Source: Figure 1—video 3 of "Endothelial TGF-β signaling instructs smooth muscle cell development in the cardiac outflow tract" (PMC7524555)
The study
The authors made zebrafish lacking both copies of the TGF-β type I receptor Alk5 (alk5a and alk5b double mutants, called alk5-/-) and ask what this receptor does in the cardiac outflow tract (OFT), the conduit that connects the ventricle to the arteries.

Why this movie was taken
It is part of the basic description of heart function in the mutant. Two living larvae at 78 hours post-fertilization are shown side by side: alk5+/+ (wild type) on the left, alk5-/- on the right. Imaging is brightfield, so no fluorescent marker is seen; the same two larvae were also filmed by confocal for an endothelial reporter in separate movies. Hearts of this age were imaged in ventral view. Labels mark the OFT and the ventricle (V). Beating-heart movies were generally recorded at 100 frames per second, covering about 3–4 heartbeats; no clock is printed, and the playback speed of this file is not stated. Scale bars 20 µm.

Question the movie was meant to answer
How does blood move through the OFT during the heartbeat in each larva, and does it differ between the two genotypes?

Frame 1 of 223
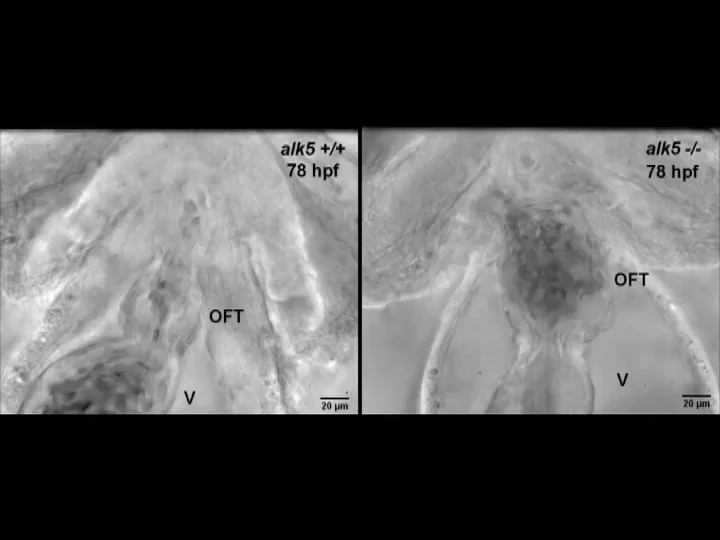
Each larva's ventricle pumps red cells into the outflow tract (OFT), which passes them on to the ventral aorta and the pharyngeal arch arteries. From other work, the OFT at this age is an endothelial tube wrapped in a thin extracellular matrix and a young smooth-muscle layer. It stretches as blood arrives and recoils afterwards, smoothing the pressure pulse, while the junction with the ventricle limits backflow. Alk5 receives TGF-β signals, which in other vessels support mural cells and matrix. The comparison asks whether the OFT still carries blood forward without it. The contrast here comes mostly from the red cells, which absorb and scatter light.

The wild-type ventricle is loaded with packed red cells, while its OFT is slender and holds only a thin file of them, as expected during filling, before ejection. The mutant is at a different phase: its visible ventricle is pale and nearly free of cells, while its OFT is a sac roughly 60–70 µm across, crowded with blood above a narrow neck, so the ventricle has probably just ejected. Because the two hearts are out of step, one frame cannot separate a permanently enlarged OFT from normal systolic distension, nor show which way the blood is moving.

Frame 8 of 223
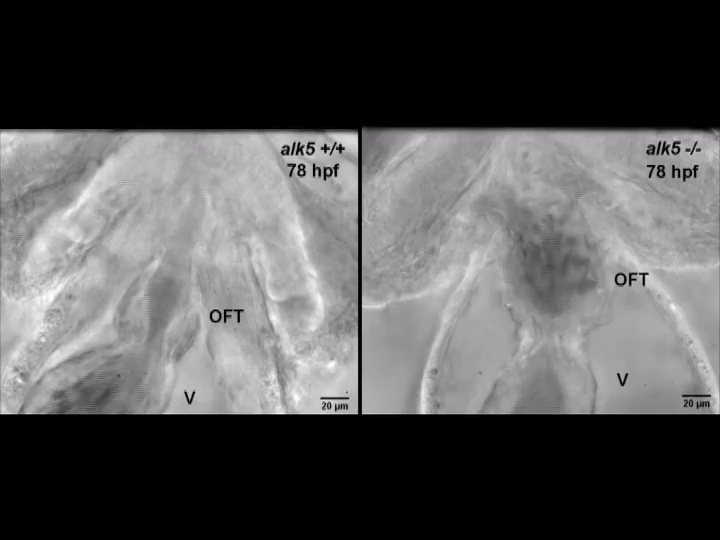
The wild-type ventricle has begun to eject. Its packed cells thin out toward the outlet as blood enters the OFT, and the thin file of red cells broadens into a column about 25 µm wide that tapers on toward the ventral aorta. Single cells blur into a smooth streak, which fits fast flow, although blur alone does not give direction. The forward reading rests on the ventricle losing cells while the OFT gains them. The lumen is probably being stretched by the incoming pressure pulse.

The mutant OFT is already losing blood backward. The cells in its pool drift together toward the ventricle, at roughly 0.1–0.2 mm/s if filmed at 100 frames per second, and the pool narrows from about 70 to 63 µm. Below the neck the ventricle widens and a smooth cone of blood spreads, as expected if the relaxing chamber draws on an OFT whose junction has not sealed. No cell can be followed through the neck, probably because flow is fastest there, and the atrium may add to the cone. The blood at the distal end also moves toward the pool, so run-off into the arch arteries is not what empties it here.

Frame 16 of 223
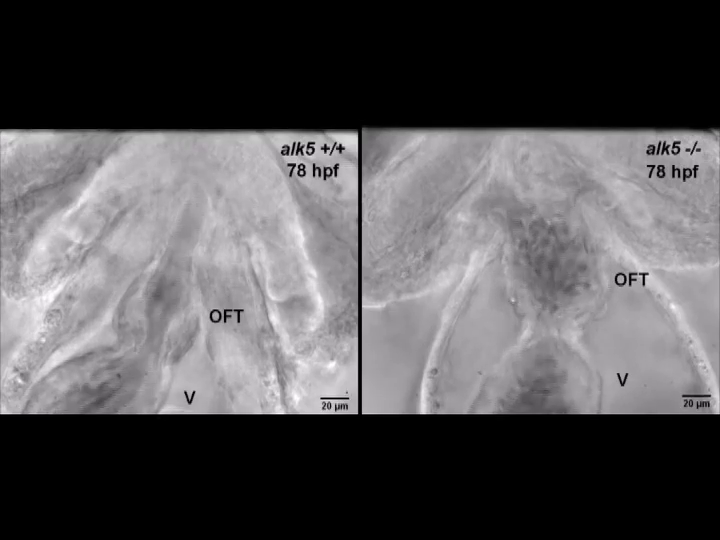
The wild-type OFT is now buffering the ejection. Its lumen swells to its widest midway through the interval as blood enters faster than it can leave. The swelling then eases into a longer column continuous with the ventral aorta, while the ventricle's packed cells continue to thin. Filling then draining within one beat is what a compliant, elastic tube should do, although recoil itself is not yet clear.

The mutant ventricle is in diastole and keeps drawing blood from its own OFT. The cells in the pool move about 8 µm back toward the ventricle, and the pool shrinks from about 63 to 53 µm wide. The sac therefore deflates strongly, but in the wrong direction. Its cells sharpen because this return flow is slower than ejection, not because they have stalled. Below the neck the ventricular wall rounds out and the smooth cone gives way to a dense mass of cells, probably with inflow from the atrium added to the returned blood.

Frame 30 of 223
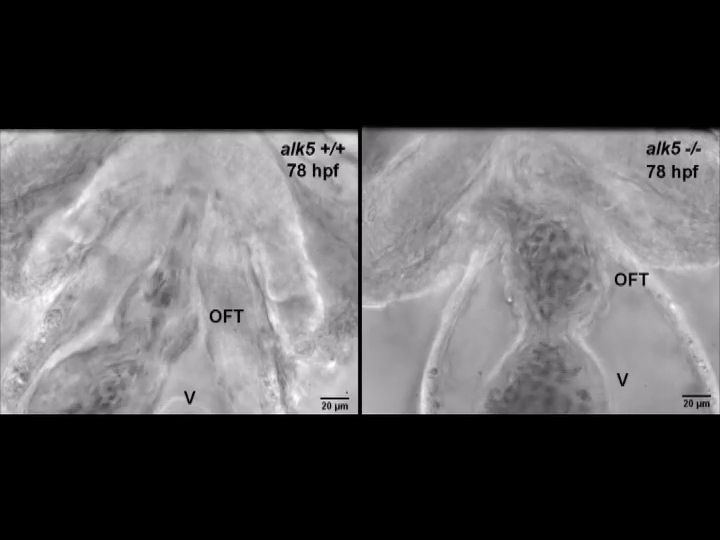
The wild-type heart passes from ejection into filling. The smooth stream through its OFT breaks into separate, sharply resolved cells as flow slows, yet these cells keep moving toward the ventral aorta. Blood thins near the ventricle, leaving a small cluster about 20 µm wide and a sparse file beyond it. Cells reappear in the paler ventricle, probably delivered by the atrium. Continued forward flow after ejection is what a recoiling OFT with a closed junction should produce, although its wall cannot be seen clearly enough to measure.

The mutant reflux runs on for the first third of the interval and then stops. The pool reaches its smallest width, about 50 µm, as the ventricle's blood broadens until cells lie just under the neck, so the full chamber probably no longer has the lower pressure. Cells then stand still in both chambers. Near the end, the pool's lower tip and the topmost ventricular cells slip slightly backward together, probably as the junction widens before the next contraction. The pool remains far wider than the wild-type column even at its smallest, so its enlargement is not merely systolic distension.

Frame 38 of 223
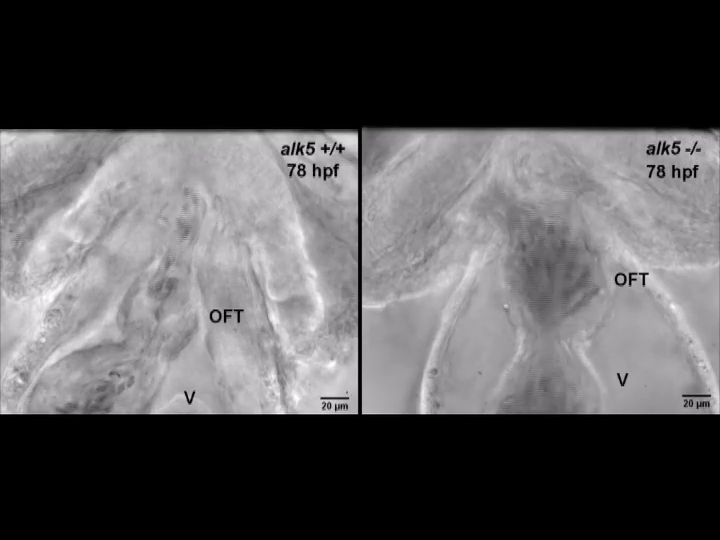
The mutant ventricle finishes a small backward slip and enters its next systole, ejecting into an OFT that never emptied. Its packed cells blur, then the chamber pales and its walls draw inward. At the same time the OFT pool darkens and widens from about 53 to 62 µm, and its cells smear into streaks fanning out from the neck toward the arteries. Cell motion throughout the pool has turned forward, so the jet spreading from the narrow neck carries the whole pool with it. This beat refills the sac with blood, much of which had just run back.

The wild-type heart stays in diastole. Ventricular cells are sharply resolved, and the small cluster in its OFT creeps forward and thins slightly while the cells ahead of it advance faster toward the ventral aorta. Its OFT thus rests narrow and still drains forward, whereas the mutant's rests enlarged and full.

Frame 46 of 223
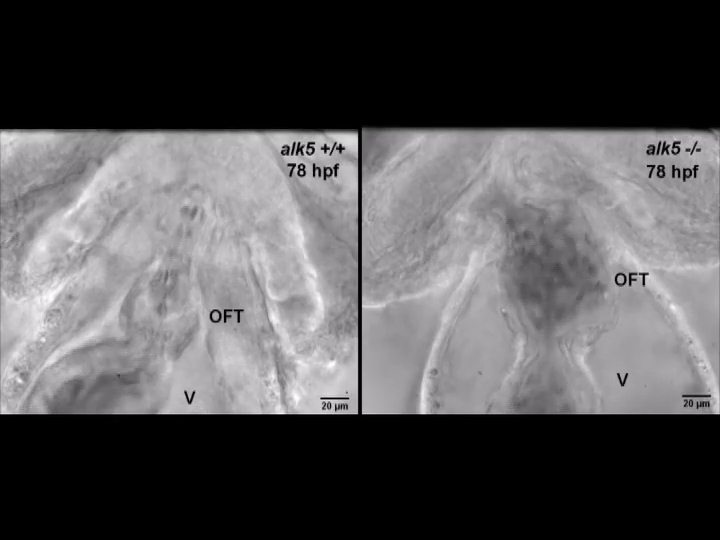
The wild-type ventricle receives a rapid late filling pulse. Its cells stay sharp and almost stationary for most of the interval. Then dense, smeared blood abruptly fills the chamber and its outer wall shifts toward the OFT, most likely because the atrium, out of view, has contracted. The OFT does not widen or darken with it. Its remaining cluster separates into a few cells and thins, with a few cells still creeping toward the ventral aorta. The ventricle-OFT junction therefore appears closed to bulk flow, and ejection has not visibly begun.

The mutant heart is in mid-systole, with forward flow near its peak. Its ventricle pales and narrows, while the OFT pool broadens from about 62 to 71 µm and its cells stream away from the neck at roughly 0.3 mm/s if filmed at 100 frames per second. The streaks fan out to the sides of the sac as well as toward the arteries, so part of each ejection goes into distending the sac. The two hearts remain out of step: the mutant is ejecting while the wild type is still filling.

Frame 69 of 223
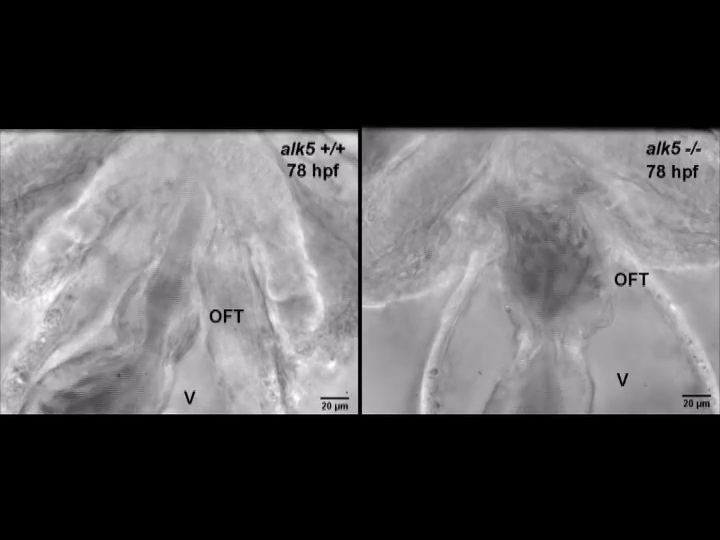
The wild-type ventricle completes filling, pauses, then starts a new ejection into an almost empty OFT. Its packed cells sharpen and nearly stop, a brief end-diastolic rest. The few cells left in the OFT then slip about 5 µm back toward the ventricle and blur, probably as the junction opens just before pressure rises. A thin stream follows and broadens to about 25 µm, reaching toward the ventral aorta while ventricular cells blur and thin near the outlet. This repeats the earlier ejection about 59 frames later, so the OFT empties and refills each beat.

The mutant passes from systole into diastole, and the blood in its OFT reverses. Forward flow slows until cells in the pool, the neck and the ventricle below all stand still, with the pool at its widest, about 73 µm. Cells just below the neck then move away from it and accelerate into a smooth, fast cone, while the cells in the pool start back toward the ventricle and converge on the neck. The ventricular walls begin to spread at the same time. An open junction that lets the relaxing ventricle pull blood out of the OFT explains this sequence better than atrial inflow, which should push cells toward the neck.

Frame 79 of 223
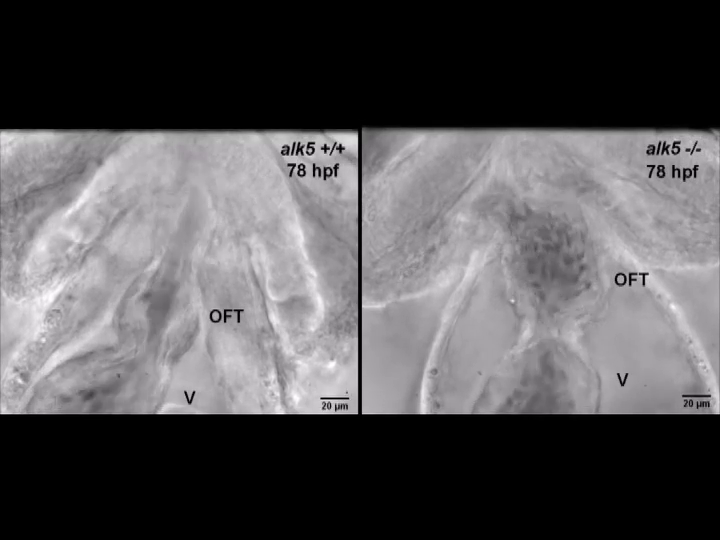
The mutant OFT empties back into the ventricle for the whole interval. Its cells move about 10 µm toward the ventricle and converge in a funnel on the neck, while the pool narrows from about 67 to 53 µm. Cells vanish from the pool's lower tip into the neck, probably because they speed up and smear there, so a pale neck does not mean a closed one. The blood at the distal corner also retreats toward the pool, which argues against run-off there as the main cause of the shrinkage. The loose wall beside the pool folds as the sac deflates, so the sac does give up its load, by recoil or by suction from the widening ventricle. That chamber rounds out, and cells sharpen within its smooth cone.

The wild-type heart is still ejecting: its ventricle pales while a smooth stream about 25 µm wide continues through the OFT toward the ventral aorta, with darker blood gathering briefly in the OFT as inflow begins to slow.

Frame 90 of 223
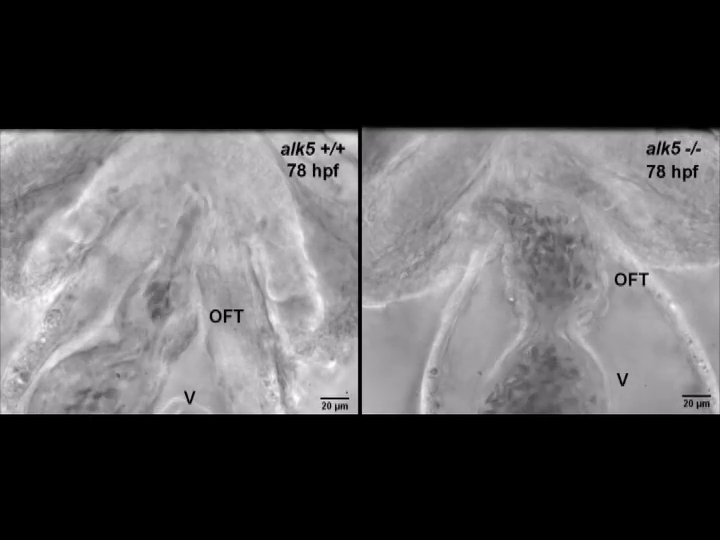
The mutant reflux ends as the ventricle fills. The pool's cells keep converging on the neck for the first half of the interval while its width falls to about 51 µm. Dense blood meanwhile surges up through the ventricle to just below the neck, probably pushed by the atrium, and its wall rounds outward. Pool and ventricular cells then stop almost together and become sharp, which suggests that pressure on the two sides of the junction has evened out. About half the projected area of blood present at the end of systole has gone from the sac, yet what remains is still about 50 µm wide.

The wild-type heart returns to early diastole. Its OFT stream thins to a streak, then slows into a compact cluster of resolved cells about 20 µm wide, with only a sparse trail toward the ventral aorta, while cells sharpen in the ventricle. The cluster and trail both keep creeping forward, so the OFT still drains toward the arteries and its junction appears to hold.

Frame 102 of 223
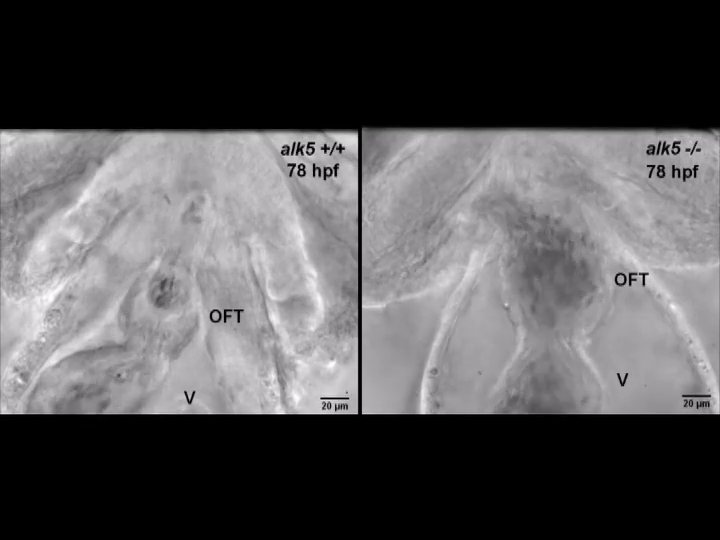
The mutant heart rests at end-diastole, slips, then ejects again into a loaded OFT. Cells in the pool and below the neck stay sharp and nearly still for the first few frames. They then shift a few micrometres backward together, toward the ventricle, probably as the neck widens before contraction. Near the end, motion turns forward: the ventricular cells blur, blood clears from below the neck and the chamber pales, while the OFT pool darkens, loses its separate cells and widens from about 51 to 59 µm. Its lower edge now tapers down to the neck, where incoming blood joins it.

The wild-type heart stays in diastole. The streak beyond its OFT breaks into a few cells that advance toward the ventral aorta, and the cluster left behind creeps forward as a rounded group about 20 µm wide. No cell returns to the ventricle, so its junction probably remains closed.

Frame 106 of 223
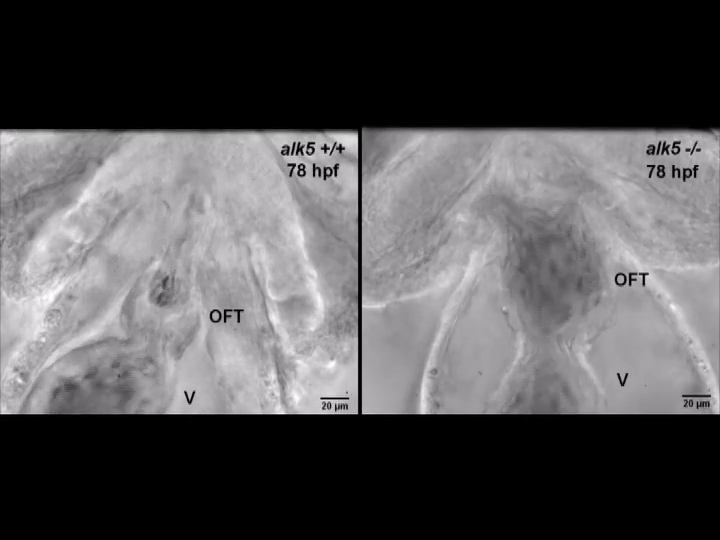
The wild-type heart repeats its late filling pulse: dense blood surges into the ventricle within about three frames, the chamber darkens and its upper wall bulges, and then separate cells reappear. This is most likely atrial contraction. The OFT cluster barely moves throughout, so the rise in ventricular filling does not reach the OFT as bulk flow, again fitting a closed junction. The pulse follows the earlier one by about 59 frames.

The mutant, meanwhile, is in early systole with forward flow already near its peak. Its ventricle pales and draws in below the neck, while the OFT pool widens from about 59 to 68 µm and spreads distally into a broad shoulder. Its cells stream away from the neck, and paler patches among them suggest that the jet carries cell-poor plasma into the crowded sac. The pool's lower end fills toward the neck as the ventricle empties, and the pool itself moves forward, so this phase is ejection.

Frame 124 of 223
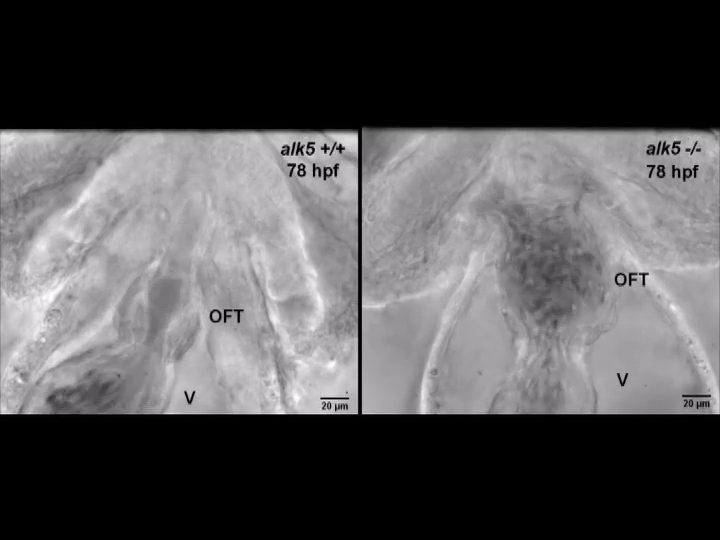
The mutant ventricle completes its ejection, and flow through the junction comes to a standstill with the neck still open. Cells rise through the neck from ventricle to OFT for most of the interval, joining the pool as its lower edge tapers down to meet them, and the pool grows from about 68 to 73 µm wide. Their motion slows steadily until cells in the pool, the neck and the narrow ventricle below are sharp and nearly still. The sac is now at its fullest above a column of blood that runs unbroken through the neck, so nothing visible seals it from the ventricle as relaxation approaches.

The wild-type heart rests with full ventricle and stationary OFT cluster, then ejects. The cluster first stretches into a short tail and slips about 4–5 µm toward the junction, probably as the junction opens. A smooth stream then quickly joins the chambers and fills the OFT to about 25 µm as the ventricular wall draws inward. This ejection follows the last by about 59 frames.

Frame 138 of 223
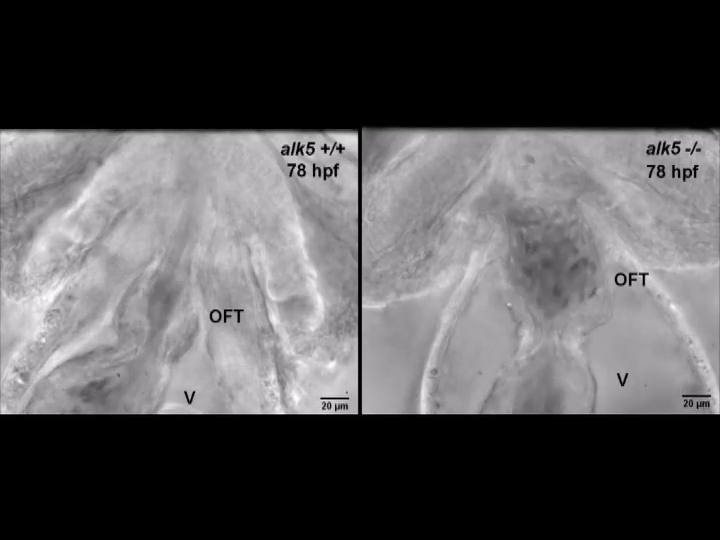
The mutant junction lets blood run backward as its ventricle relaxes. Cells that had just risen into the neck stop, turn and move down into the ventricle within a few frames, reaching at least 0.6 mm/s if filmed at 100 frames per second before they smear into a smooth cone. The ventricular walls then spread. Above, the whole pool follows, its cells converging on the neck as it narrows from about 73 to 64 µm. Cells near the distal end move the same way, so the sac is emptying mostly toward the heart. The neck turns pale while this goes on, probably because fast cells are too smeared to see. Atrial inflow may join lower in the chamber, but it would push cells toward the neck rather than away from it.

The wild-type heart sustains ejection instead: its ventricle loses its packed cells as a smooth stream extends through the OFT toward the ventral aorta. The OFT column, about 25–30 µm wide, later becomes spindle-shaped, suggesting slowing inflow with continued forward drainage.

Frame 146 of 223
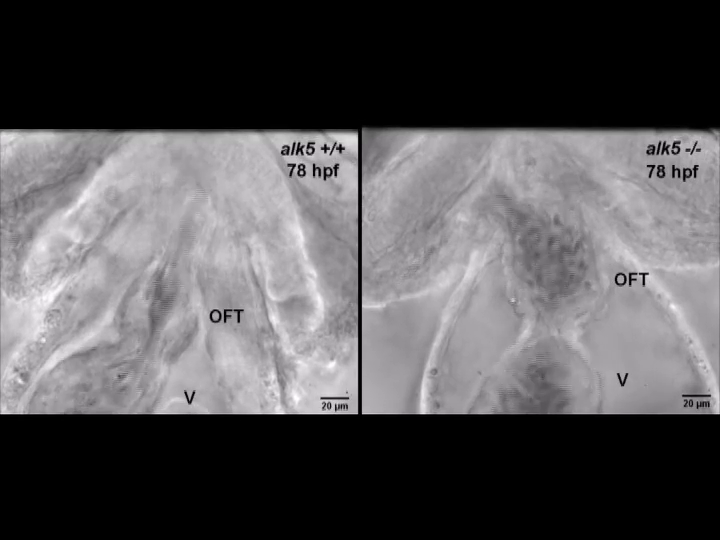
The mutant OFT keeps losing blood toward the ventricle while that chamber moves into the main part of its filling. The pool's cells still converge on the pinched neck, and the pool narrows from about 64 to 52 µm, its lower tip loosening into scattered cells. The neck looks pale and narrow, so either plasma and smeared cells still leak through it or some blood leaves along a path out of the plane. The blood at the distal corner moves toward the pool, which gives no support for run-off there. In the ventricle, walls spread into a rounded dome, and the faint cone becomes a dense, mottled mass of cells that builds from deeper in the chamber, most likely supplied by the atrium.

The wild-type heart finishes ejection as its ventricle loses its dense patch of cells. Blood in its OFT first gathers into a cluster, then elongates and narrows to under 20 µm while the distal streak fades. Its cells still move toward the ventral aorta, so the thin tail near the ventricle is trailing ejection rather than reversal. The narrowing may reflect only the passing stream, because the wall is not clear.

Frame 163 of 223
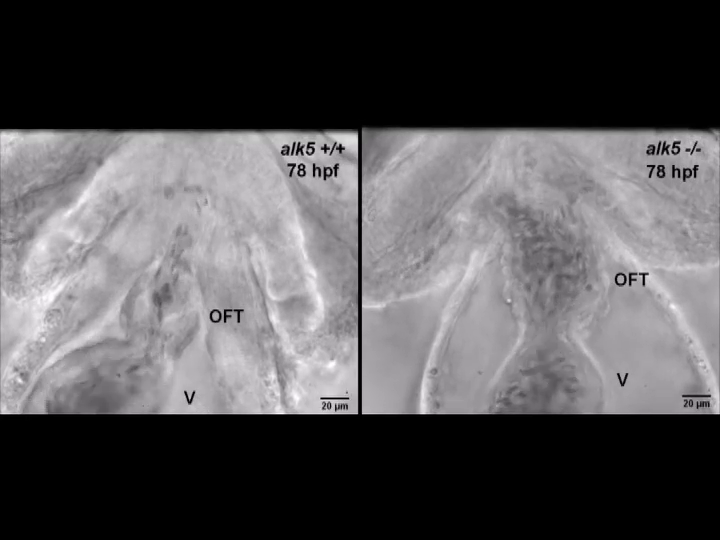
The mutant reflux stops, the ventricle finishes filling, and the junction opens again. The pool's cells move back for only the first few frames, then stand still at about 51–53 µm width. Packed ventricular cells rise toward the neck, probably with atrial contraction, and the dome gives way to a wider channel. Ventricular and OFT cells nearly meet there, then both shift slightly backward before motion turns forward in the last frame, when the neck turns cell-poor and ventricular cells thin below it. Systole is probably beginning. This beat too will load an already full sac.

The wild-type heart rests, then receives another late filling pulse, about 59 frames after the last: dense, smeared blood abruptly bulges the ventricle while the OFT cluster stays put, again fitting a closed junction. Before the pulse, the cluster creeps forward and cells ahead of it travel some 25 µm toward the ventral aorta, so the wild-type OFT goes on draining forward through diastole.

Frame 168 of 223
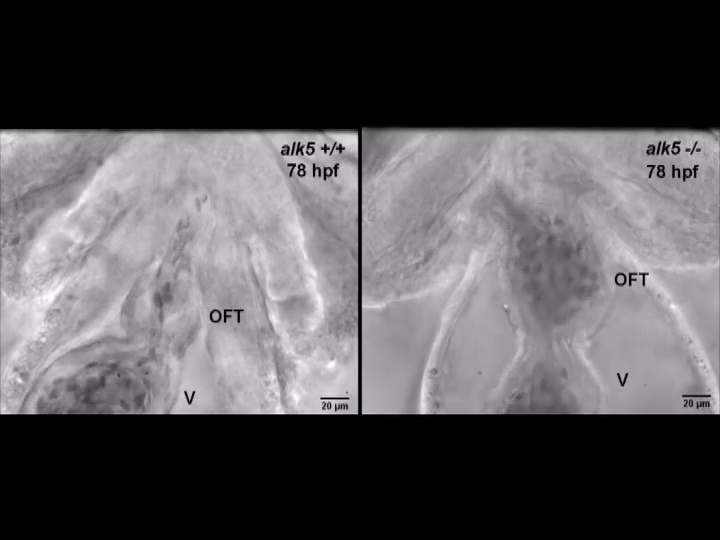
The mutant ventricle ejects through the newly opened junction into its already loaded OFT. Ventricular cells smear and clear from below the neck, and a faint narrow stream then links the chamber to the pool, where streaks run distally from the neck. The pool darkens, widens from about 53 to 64 µm and rounds out at its lower end, while the loose, folded wall beside it smooths. Slack taken up as blood arrives supports real distension rather than mere redistribution of cells, and shows that the sac still yields to pressure. The whole pool moves forward as the jet enters. This ejection comes about 65 frames after the last, so the mutant's beat is slightly longer than the wild type's 59.

The wild-type heart settles into end-diastole: ventricular cells sharpen after the late filling pulse, while the OFT cluster stays in place, so its junction probably remains closed.

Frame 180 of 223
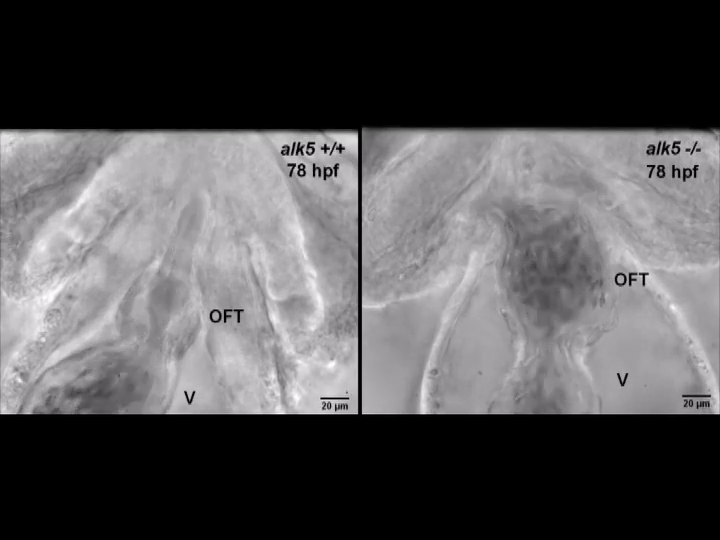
The mutant ventricle continues to eject, and forward flow fills the sac to its widest. The ventricle pales and narrows while the OFT pool widens from about 64 to 73 µm. Its smeared centre, probably the jet, breaks up into distinct cells as flow spreads, and cells at the lateral edge barely move. Blood streaks through the neck and meets the pool's lower tip as a blurred tongue above scattered ventricular cells. Cells in the pool and below the neck are still moving toward the arteries, so this streak is late ejection and not regurgitation. The neck stays open throughout.

The wild-type heart goes from rest to ejection. Its OFT cluster again draws out and slips a few micrometres toward the junction, then disperses, and the distal file is swept into a smear before dense blood arrives, probably by plasma pushed ahead. A smooth stream about 25 µm wide then fills the OFT as the ventricle lightens.

